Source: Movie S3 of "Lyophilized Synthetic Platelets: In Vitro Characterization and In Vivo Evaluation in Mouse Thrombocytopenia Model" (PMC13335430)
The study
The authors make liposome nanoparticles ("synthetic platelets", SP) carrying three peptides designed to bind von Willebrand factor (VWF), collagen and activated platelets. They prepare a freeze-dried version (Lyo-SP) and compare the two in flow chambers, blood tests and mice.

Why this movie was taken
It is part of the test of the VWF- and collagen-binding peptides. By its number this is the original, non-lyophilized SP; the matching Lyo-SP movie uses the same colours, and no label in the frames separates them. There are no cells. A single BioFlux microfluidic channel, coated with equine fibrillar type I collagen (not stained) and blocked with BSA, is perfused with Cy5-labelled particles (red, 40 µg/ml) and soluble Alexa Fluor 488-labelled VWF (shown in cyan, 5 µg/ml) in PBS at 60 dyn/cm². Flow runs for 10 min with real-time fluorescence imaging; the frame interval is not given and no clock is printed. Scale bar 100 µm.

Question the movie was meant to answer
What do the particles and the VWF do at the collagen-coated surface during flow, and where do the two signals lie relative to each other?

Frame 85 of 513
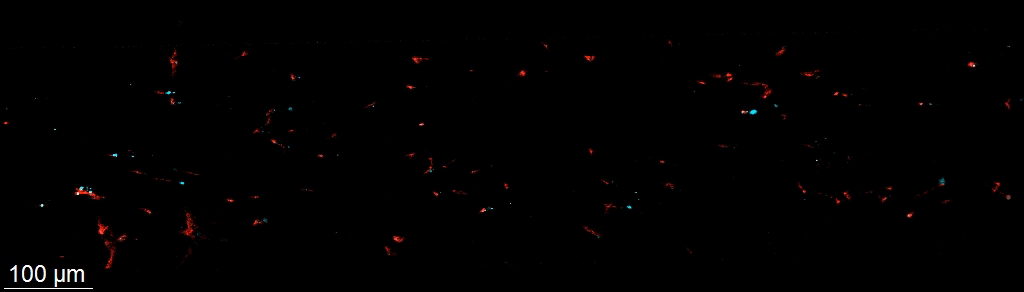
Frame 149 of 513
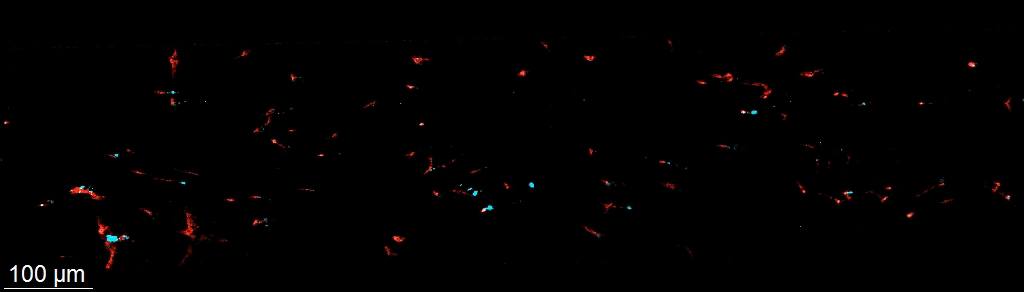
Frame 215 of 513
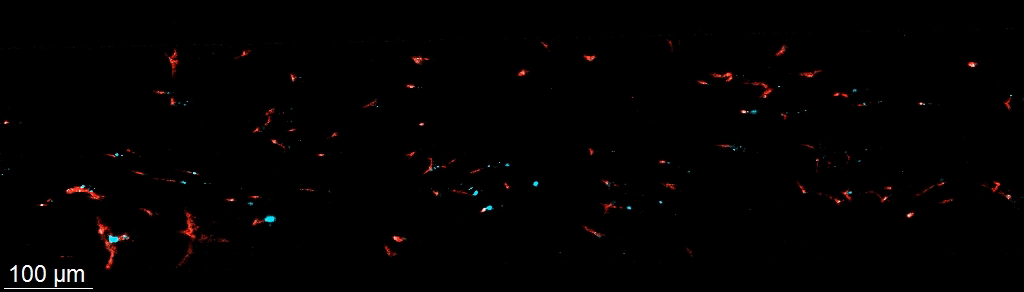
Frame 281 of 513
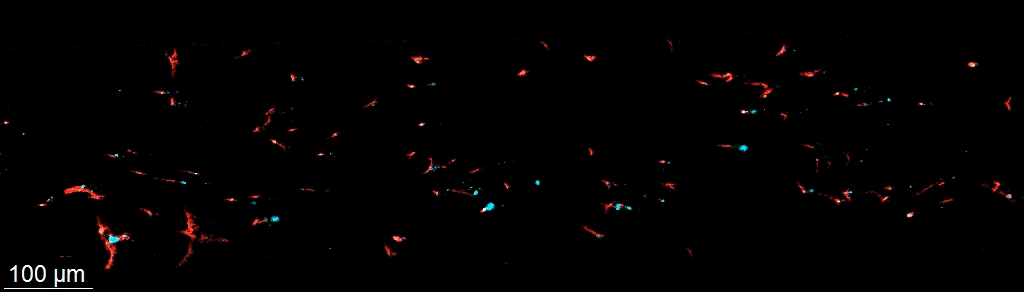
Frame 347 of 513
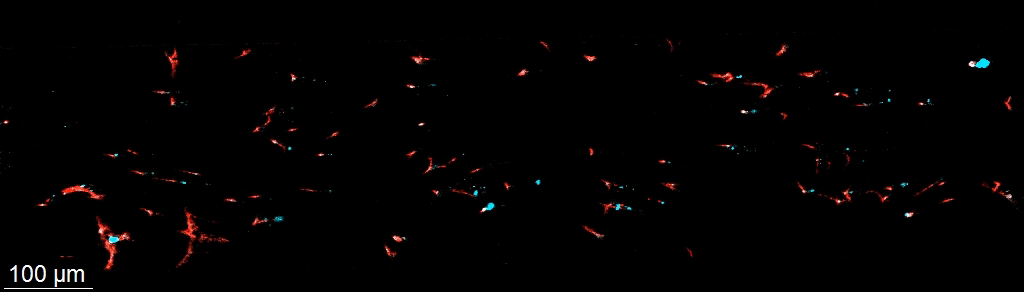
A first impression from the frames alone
A particle-loaded band behaves like a flag hinged at its downstream foot, then breaks at the edge of that foot. Seen: the band thickens and extends upstream for most of the run, then within one recorded image lies straight downstream of the former foot. It lengthens slightly, and by frame 424 only a stub remains, closely matching the position of the original foot. Inference: the foot was the strongest wall anchor. The upstream attachment failed first, the band swung over or slid along the flow, and tension then concentrated at the edge of the anchored foot. Particle loading may have added drag until anchorage failed, so particle capture could weaken its own substrate; fatigue or a poorly adsorbed fibre would look the same. A hinge swing should reverse the order of particle signal along the band, while a slide should preserve it.

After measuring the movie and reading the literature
Particle-coated strand flips on its anchor, then snaps
In one flow movie, a single 50 µm strand covered with artificial platelets appears to flip over its downstream anchor within one image, stretch mainly beside that anchor and break there; why it failed was not tested.

This is one strand in one movie (1 of 82 red objects in frame 373), and what made it fail was not tested. The collagen is unstained, and no movie compares particle load at equal shear.

The first reader's description holds. A red band at lower left gains red at its upstream end while landmarks inside it stay nearly still, so material is added rather than pulled. Between two recorded images (376 and 379) it leaves its arched position and lies straight downstream. Ridge length is unchanged (44.1 and 44.2 px, about 49 µm), the foot keeps its place and summed brightness, and the field does not drift.

In the same image a VWF dot between the band and a separate upstream fragment vanishes (488 to 0), and the fragment shifts about half a pixel, after slight movement two images earlier. I infer a thin loaded link that parted there.

Flip or slide? The swing itself was not caught. The foot stays put and is what remains at the end, favouring a flip. Red order along the mobile part is reversed (0.67-0.81 mirrored, at most -0.03 translated). Other measurements are weaker or contrary: full-length red is matched by 9-21% of random shifts, and green just after the flip favours translation before later favouring the mirror. Red fell 28% and green 25% at the flip, the foot patch correlates only 0.50 across it, and a faint extension of the foot halves. The profile test is therefore supportive only; the fixed foot and the upstream recoil carry the case, at about 82%.

The strand then lengthens, by about 27% from foot to VWF landmark and about 3% from landmark to tip, without visible thinning. Between 415 and 418 everything beyond the foot is lost, leaving a stub where the foot was. Elongation beside the anchor preceded the break; tension there is inferred.

The full sequence appears in 0 of 4 other flow movies. In the Lyo-SP movie 3 elements vanished abruptly, one after rearranging, none leaving a clear stub. Stained collagen without particles showed no VWF-free loss, but that movie is fading, blurred and unmatched. These counts neither show nor exclude an effect of particle load.

The passages read, Figure 3A/B and the supplementary text treat the movie as adhesion only; supplementary images were not visible to me. Creep rupture of bead-marked streamers and flipping of broken tethers are known. What is left is their sequence in one particle-coated strand, and a caution that adhered signal can drop because a strand leaves.

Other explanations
Slide downstream: ~9%. For: green order at 379-385, and a landmark near mid-band that fits both models. Against: foot and stub share one place; mobile red order reversed.
Old band left and another aggregate landed on the foot: ~5%. For: 28% red loss, foot patch r 0.50. Against: conserved length, foot brightness, simultaneous recoil.
Artefact of drift, splice, focus or scaling: ~1%. Against: neighbours unmoved. Other: ~3%.
Core is a particle or VWF-particle strand, not collagen: ~25%; independent of the flip. Upstream accretion fits it. Needs stained collagen.
Particle load caused failure, versus a poorly adsorbed or fatigued fibre: not testable here. Count against generality: 1 of 82 red objects, and 0 of 3 abrupt S4 losses left a stub. The S2 zero is weak: another channel, dye-treated, fading (180 to 72), blurred, and its positive control was a large bright segment (189 px).

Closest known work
Nearest: PMC4997318 (opened by passages): bacterial-floc streamers marked with 200 nm beads creep under flow and fail locally. Same: tethered, particle-marked strand, creep then local rupture. Differs: biofilm polymer, necking, failure far from walls, no flip in the passages read.
PMC4928115 (opened by passages): broken neutrophil tethers swing downstream within 100 ms to become flow-aligned slings. Same: upstream anchor lost, fast flip about the remaining attachment. Differs: cell membrane tether.
PMC3552855 (opened by passages): collagen fibres can extend into the lumen in flow assays.
PMC6696590, PMC5567343: abstracts only, no strand failure described.
Left as new: the two-step sequence, flip then break at the foot, in one synthetic-platelet-coated strand.

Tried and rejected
Full-length mirror/translate correlation as a decisive test: 9-21% of random shifts match the mirrored red. VWF landmark order: near mid-band, both models place it alike. S2 blue-minus-green losses: the five inspected were VWF arriving over collagen. Sliding as the cause of upstream growth: internal features near-stationary. Looser thresholds add small losses, 6 events in S3 and 10 in S4 at threshold 40; the extra ones were not inspected, so rare-event counts depend on threshold. S5/S7 losses were not inspected.

